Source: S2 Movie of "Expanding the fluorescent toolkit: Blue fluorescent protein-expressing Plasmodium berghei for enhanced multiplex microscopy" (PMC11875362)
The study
The authors make two lines of the rodent malaria parasite Plasmodium berghei that express a cytosolic blue fluorescent protein (eBFP2 or mTagBFP2) from the Hsp70 promoter, and compare them with an mCherry-expressing line through the life cycle in mosquito, cultured cells and mouse.

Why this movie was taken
It is part of the check on sporozoites, the stage that is passed from mosquito to mammal. This one shows the eBFP2 line (PbeBFP2); companion movies show the mTagBFP2 and mCherry lines. Sporozoites were taken from mosquito salivary glands 18 days after the infected blood meal, activated in serum-containing medium, spun onto a glass-bottom plate, kept 10 min at 37°C and imaged live by widefield microscopy. No host cells are described in this assay. Single greyscale panel; the bright signal is presumably the eBFP2 filling the parasite. 30 frames; the frame interval is not stated. The white bar is a scale bar with no printed length (10 µm in the related figure).

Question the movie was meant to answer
Do sporozoites of the eBFP2 line move, and if so, in what pattern and how fast?

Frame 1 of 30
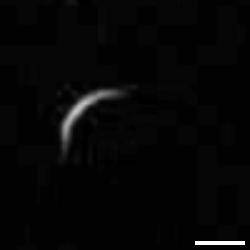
A single *P. berghei* sporozoite, the stage a mosquito injects into skin, lies on the glass as a slender crescent. Its bend is built in: in other work, the curvature is attributed to subpellicular microtubules and the inner membrane complex beneath the plasma membrane. Sporozoites have no flagellum and do not crawl by changing shape. They glide: adhesins such as TRAP, secreted from micronemes at the apical end, grip the substrate, and myosin A anchored in the inner membrane complex drives actin filaments and their linked adhesins rearward, pushing the cell forward. On flat glass, a curved cell gliding this way usually traces circles, whereas in skin the same motor carries it toward blood vessels.

The serum-containing medium and warmth should have switched on secretion and adhesion, so the test is whether eBFP2-expressing parasites still glide, and how. Here eBFP2 presumably fills the cytosol from the middle to both tapering ends, suggesting an intact cell that has retained its protein. The whole arc lies nearly in focus, consistent with lying flat on the glass, though its ends fade and may be lifted or simply thinner. One frame cannot show movement, attachment or which end is apical.

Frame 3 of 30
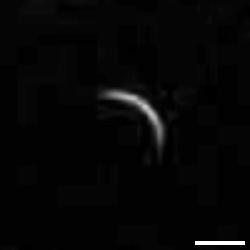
The sporozoite is gliding. It travels along the arc of its own crescent, turning through roughly a quarter circle clockwise in this view, at a similar pace in both steps. Both ends advance together with the concave side facing inward, and the rear now sits on a path that the front half occupied at the start. This argues against drift, which would not steer a cell along its own curve, and against waving, which would leave one end pinned.

The leading end, now swinging round the far side of the circle, is therefore probably apical. Underneath, adhesins are presumably being gripped and pulled rearward by actomyosin while rear contacts let go, since the tail follows without visible snagging. The crescent looks briefly flatter midway, which could be slight bending at the front or blur from motion. So this eBFP2 parasite has a working motor. It covers roughly two fifths of a body length per frame, but true speed needs the frame interval.

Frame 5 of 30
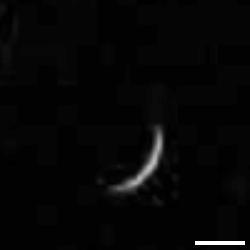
The sporozoite keeps gliding around the same circle, nearly another quarter turn clockwise in this view, making about half a lap since the start. Its rear now lies roughly where its front stretch was two frames ago, and the arc still bends around much the same centre. The two steps are similar, each close to 40% of a body length.

Such even progress suggests that adhesion and release stay balanced: new contacts probably form toward the front as old ones detach at the rear, while myosin keeps pulling. A sticking tail would stall or stretch the cell; parasites that cannot cleave the adhesin TRAP properly do get stuck by their posterior end (PMC3406075). The briefly flatter cell with a faint front tip is curved again by now, so slight lifting or blur remains possible.

Turning has not reversed. In other work, most circling sporozoites share one handedness, counterclockwise as usually reported (PMC3402405, PMC12884444), linked to their built-in asymmetry, but here the viewing side is unstated, so absolute handedness stays open.

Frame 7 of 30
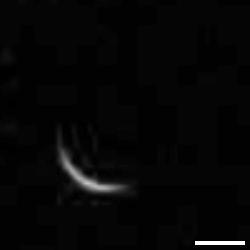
The sporozoite keeps gliding around the same circle, with no reversal or stop. Front and rear both advance clockwise in this view, by somewhere near another quarter turn, so it has now covered about three quarters of a lap. Its circle matches the cell's own bend, supporting the idea that the rigid, curved cortex sets the path while actomyosin supplies the push. The second step is perhaps slightly shorter, but not enough to claim slowing.

The leading tip appears as a faint thin extension, making the cell look longer. True stretching would require the rear to lag on stuck contacts. More likely the thin apical end was simply dim earlier, or moved during exposure. The rear also fades now, so neither end shows clear snagging.

The cell spans about two scale bars. Since *P. berghei* sporozoites are usually around 10–12 µm long, the bar here may be nearer 5 than 10 µm, which would halve any speed calculated from it.

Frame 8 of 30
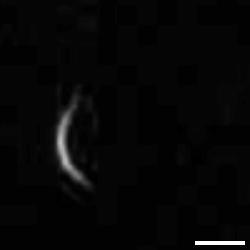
The sporozoite glides on without pause, turning about another eighth of a lap clockwise, so it has now covered roughly five sixths of its circle. Front and rear each advance by about two fifths of a body length, and the rear now lies just short of where the middle of the cell was one frame ago. Because the tail keeps pace and body length barely changes, stretching on stuck contacts looks unlikely: adhesins are probably still being released at the rear as fast as the front engages new ones.

The leading end again looks thin and dim, which fits a narrow apical tip holding little cytosolic eBFP2 better than a one-frame blur. The crescent is perhaps slightly more open, within what a flexible cortex or slight tilt could give. Faint arcs beside the cell are probably image-processing echoes; gliding sporozoites are known to shed surface protein trails, but cytosolic eBFP2 should not label them.

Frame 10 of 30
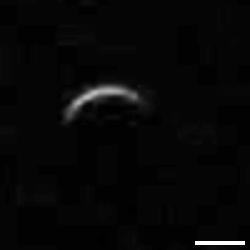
The sporozoite has by now closed its first lap and started a second, turning another quarter clockwise in two similar steps. Completing a lap takes about eight frames. Its track still curves around the same centre: the motor apparently keeps pushing along a path set by the cell's curvature, without slipping sideways or letting go. That continuous circling answers the pattern question for this eBFP2 parasite.

The rear advances about two fifths of a body length each time, so release there is not stalling. The eBFP2-filled body now ends more abruptly at the front, with only a faint haze beyond. Since the rear kept its pace and the cut is straight, the narrow, dim tip is probably being lost to video compression, although a slight lift of the apical end cannot be excluded.

The circle traced by the body's midline is about 1.9 bars across, almost the same as the cell's own arc length. For a cell that is usually 10–12 µm long, that again favours a bar nearer 5 µm.

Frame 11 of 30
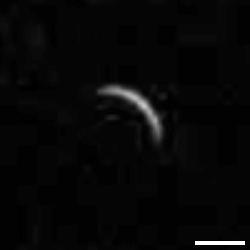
The sporozoite glides further into its second lap, still clockwise in this view. Its rear now sits about where its middle was one frame ago, a move of close to half the visible body length and rather more than an eighth of a lap. This is one of the longer steps so far, about 50° of turn against a usual 44°, though still close to the frame-to-frame scatter. Clean passage of the rear suggests its adhesins are still being released or shed as fast as myosin pulls the cell past them.

The front tapers smoothly again beyond the stretch that showed only haze. The blunt front was therefore transient and more likely an effect of compression on a thin, dim tip than a failure of apical adhesion. Even if the tip did detach briefly, contacts further back evidently held the cell on course, since its path and curvature have hardly changed.

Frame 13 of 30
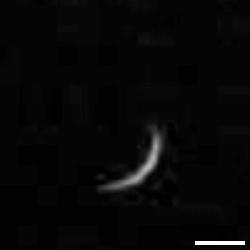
The sporozoite carries its second lap round by about another quarter turn clockwise, holding the same circle and roughly the eight-frame lap time. So the motor has not tired or changed direction, and contacts with the glass are probably still turning over at the same overall rate.

Within this interval, the two ends seem to advance out of step. The rear moves further in the first step, while the front ends bluntly in a haze and the visible body looks shorter; in the second step, the front reappears as a thin, sharp taper further along the circle. In other work, an adhesion forms at the front, grows and then disassembles at the rear, and slow build-up alternates with fast movement (PMC12583564), which could make the two ends gain unequally. Compression, which also cut the front short around frame 10, could produce the same look by hiding the thin tip. Since the cell's middle stays on its circle throughout and moves evenly, contacts there probably hold the course.

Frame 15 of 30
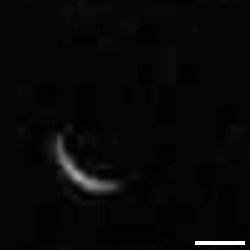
The sporozoite glides through another quarter turn clockwise and is now about three quarters of the way round its second lap. The middle of the cell advances by similar amounts in both steps, about 43° and then 49°, along the same circle. The actomyosin motor is therefore delivering steady net propulsion, with adhesion and release still balanced and no sign of the cell working loose from the glass.

The ends again look out of step: the rear gains more than the front in the first step, when the front is blunt and hazy, then both ends move on together as the tapered tip reappears. This has now happened around frames 10, 12 and 14. The halo left behind the rear is only a few per cent of the cell's brightness, too weak for neighbouring frames to have been mixed together, so blending is not the explanation. A thin front tip lost to compression in some frames is the simplest reading. Real front and rear adhesion cycles may still exist, but the cell's middle is the safer measure of its speed.

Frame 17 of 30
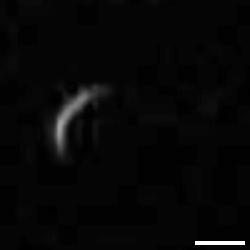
The sporozoite rounds off roughly its second full lap, its middle gliding nearly another quarter turn clockwise in two almost equal steps. Two laps on nearly the same circle mean the actomyosin motor is not visibly tiring. To sustain this, adhesins probably have to be delivered continually to the surface and cut loose again. In other work this cutting is done by a rhomboid protease and is needed for normal gliding; the likely enzyme, ROM4, covers the whole surface and is not concentrated at the rear (PMC3406075).

The leading end reaches well forward in the first step, then fades into haze in the second as the front half looks straighter. Brief apical lifting, slight bending, motion blur and compression all remain possible for that end. The eBFP2 outline is also beginning to look slightly dimmer and broader than in the first lap, as a small change of focus would cause.

The cell's middle covers about 0.7 of a bar per frame. If the bar is 5 µm, that is about 3.5 µm, so average speeds of 1–2 µm/s, reported for sporozoites on glass (PMC12884444), would imply some 2–4 s between frames, a guess until the interval is known.

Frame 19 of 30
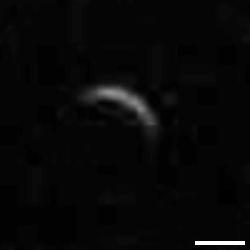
The sporozoite starts its third lap with nearly another quarter turn clockwise, gliding along the same circle without pausing or reversing. Its middle passes through the stretch where the front lay at the start of the interval, so the actomyosin motor still drives the cell along its own curve. The rear's end is dim, so I would not read its small, uneven gains as a tail held by unreleased adhesins.

The front half that looked straighter is curved again one frame later. If that was real bending, the cortex sprang back at once, as expected of a stiff microtubule-supported shell.

The front then seems cut off along a straight edge, yet continues faintly beyond it on the same curve. Such an edge is video compression and not anatomy, which strengthens that reading of the earlier blunt fronts. They give no firm evidence for cycles of front detachment.

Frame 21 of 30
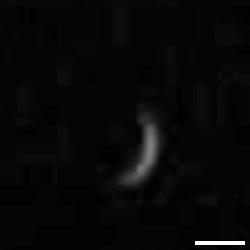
The sporozoite keeps gliding clockwise, its middle advancing by nearly a quarter turn, so it is now about halfway round its third lap on nearly the same circle. The actomyosin motor is therefore still pushing against adhesions that form and release without lastingly holding the cell.

The two steps are unequal: the middle turns only about 34° in the first and about 55° in the second, against a usual 44°, and the rear and front both move further in the second. This is the clearest unevenness so far. In other work, gliding speed rises and falls as adhesions slowly build up and the cell then moves quickly over them (PMC12583564), which would fit a brief lag and catch-up, but unevenly timed frames would look the same. The front's clean taper midway, where the faint continuation had been, supports reading the earlier cut-off as artefact and not apical detachment.

The eBFP2 signal is dimmer at its brightest and the body is correspondingly broader, so the total light from the cell has changed little since the first laps. That points to the cell going out of focus more than to bleaching. Near-ultraviolet or violet light, which excites blue proteins, can harm cells, yet continued circling gives no sign that this parasite's propulsion is failing.

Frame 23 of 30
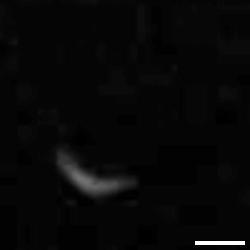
The sporozoite is still gliding clockwise on its circle. Its middle advances by about another quarter turn, bringing it roughly three quarters of the way through its third lap. The rear now lies about where the front was at the start of the interval, so the tail still follows the path the front took, as expected if contacts keep releasing behind while myosin pulls on new ones ahead. Both steps are at or a little above the usual length, so the short step before frame 20 was not the start of a slowdown. Both ends are too hazy to read as stick-slip. The apparent kinks in the body also shift between frames and have abrupt edges, so they are more likely compression than bending of the stiff cortex.

The eBFP2 signal has dimmed further at its peak, making a one-frame flicker unlikely, and the body is softer and broader again. Light is being spread more than lost, so defocus remains the better explanation, with at most modest bleaching. Dimming alone says nothing about motor strength: the cell keeps close to its earlier eight-frame lap time, with no evident light damage to propulsion.

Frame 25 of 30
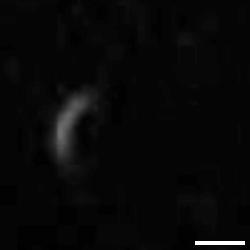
The sporozoite glides clockwise through nearly another quarter turn, roughly completing its third lap on the same circle. Both ends advance along the cell's curve, and the body passes through the region where only its leading end lay at the start. Propulsion therefore continues, with adhesins presumably still engaging and releasing without anchoring either end. The second step looks somewhat shorter, but faint ends blur the measurement and one short step is not evidence of a tiring motor. The angular bend of the previous frame has given way to a smooth crescent, consistent with a stiff cortex and with the kinks being compression.

The eBFP2 outline stays dim and soft, especially at the rear, yet the total light from the cell is close to what it was in the first laps. Defocus therefore explains most of the change, leaving little for bleaching. Leakage of eBFP2 through a ruptured membrane would lower the total too, and would probably collapse the ion and energy balance that the motor needs. The preserved total and sustained circling both argue against that, although slight light stress cannot be excluded.

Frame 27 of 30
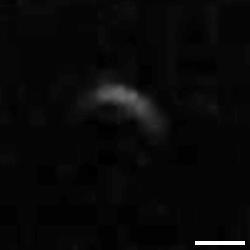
The sporozoite has begun a fourth lap, gliding about another quarter turn clockwise around nearly the same circle. Its middle moves a similar distance in both steps, so the slightly short step before this was not the start of a slowdown. To keep this up, myosin A must have ATP, which in this stage probably comes from both glycolysis and mitochondrial metabolism, and adhesins must still link actin to the glass. Both ends now fade into haze, so their separate gains cannot show whether release alternates between front and rear.

The eBFP2 signal has not clearly dimmed further, and its total is unchanged. Bleaching should continue under steady illumination, so this also favours defocus as the main cause of the earlier dimming. If the focal plane has drifted off the glass, the cell need not have moved; circling at the same pace suggests that it is still attached. The weaker-looking reporter is not accompanied by weaker gliding. The notch in the front half has a sharp edge typical of compression, so I do not read it as cortical bending.

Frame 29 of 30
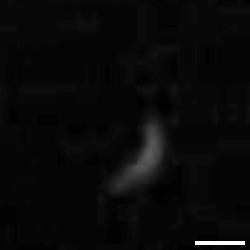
The sporozoite keeps gliding clockwise on its circle, its middle advancing another quarter turn in two similar steps of about three quarters of a bar. It is now about halfway round its fourth lap, still taking about eight frames per lap, so propulsion and turnover of adhesions have stayed balanced, with no sign of fatigue. The rear follows cleanly along the cell's curve. The front's straight cut-off between the two steps is compression, so its apparent gains are not reliable.

The eBFP2 signal is slightly weaker again at its peak, now about half its starting value, but the body is about twice as broad and the total light has fallen little on the scale displayed. Defocus remains the main cause, with a modest share of bleaching possible.

For this parasite, the pattern is persistent one-way circling. Its speed is close to six bar lengths per lap, but converting that needs the bar length and frame interval. One cell cannot show what fraction of the line glides, or whether eBFP2 alters speed relative to the mCherry line.

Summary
A *P. berghei* sporozoite glides on glass without flagella or shape-driven crawling. In other work, apically secreted adhesins grip the substrate while myosin A, anchored beneath the plasma membrane, pulls actin-linked adhesins rearward. The stiff, curved cortex then turns forward thrust into circling. The movie shows the motion, while the molecular events are inferred.

From frame 1 to 29, this eBFP2 sporozoite circled clockwise as displayed, without a visible stop, reversal or detachment. It closed its first lap just after frame 9, its second near 17 and its third near 25–26, and was almost halfway through a fourth by 29. Its middle kept to nearly the same circle, and its tail followed the path of its front, so adhesion and release were probably well balanced. Steps averaged 44° per frame; the most uneven pair, about 34° then 55° around frame 20, could be an adhesion cycle or uneven frame timing. Hazy, compression-cut ends gave no firm evidence of stick-slip. From about frame 14 the eBFP2 image gradually softened and its peak fell by about half, while the total light fell little. That is mainly loss of focus, and gliding kept its pace.

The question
The movie answers this partly. Frames 1–8 clearly show that this eBFP2 sporozoite moves, and frames 8–29 show persistent one-way circling. This direction assumes no whole lap was missed between frames, which the smooth progress supports.

Speed is measurable only relatively: about 8.2 frames per lap, or 0.73 bar length per frame, on a circle about 1.9 bars wide. A 10 µm bar gives about 7 µm per frame, and a 5 µm bar about 3.7 µm. Without the interval, µm/s cannot be stated. The companion cells also circle one way, turning about 39° per frame (mTagBFP2) and 24° per frame (mCherry), but with no stated intervals and one tracked cell each, this is not a speed comparison. Nor can one cell give the motile fraction.

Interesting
1. The sporozoite circles clockwise as displayed, whereas published sporozoites mostly circle counterclockwise (75% against 9% clockwise in one Matrigel study, PMC3402405). The tracked cells in the mTagBFP2 and mCherry movies also circle clockwise, so a mirrored view or a different viewing side is more likely than three minority cells. I am sure of the displayed direction but not of the true handedness. Scoring many cells with a documented viewing side would test this.

2. The eBFP2 signal looks weaker while gliding persists (frames 17–29), yet the body broadens as its peak falls, so most light is spread and not lost. The mTagBFP2 cell and its neighbours blur in the same way, while the mCherry cell stays sharp, which suggests focal drift in the two blue recordings. I am confident that defocus dominates; some bleaching remains possible, since the display scale is unknown. Any light damage was too mild to slow this cell visibly. Refocused imaging of fixed sporozoites under the same exposure, and varied light doses on live ones, would separate bleaching, focus and phototoxicity.

3. The path's radius matches the cell's own radius of curvature to within a few per cent over more than three laps, suggesting that cortical shape sets the track. I am moderately sure, since adhesion placement could also steer. Comparing cell and track curvature across many sporozoites, including mutants with altered cortical shape, would test it.

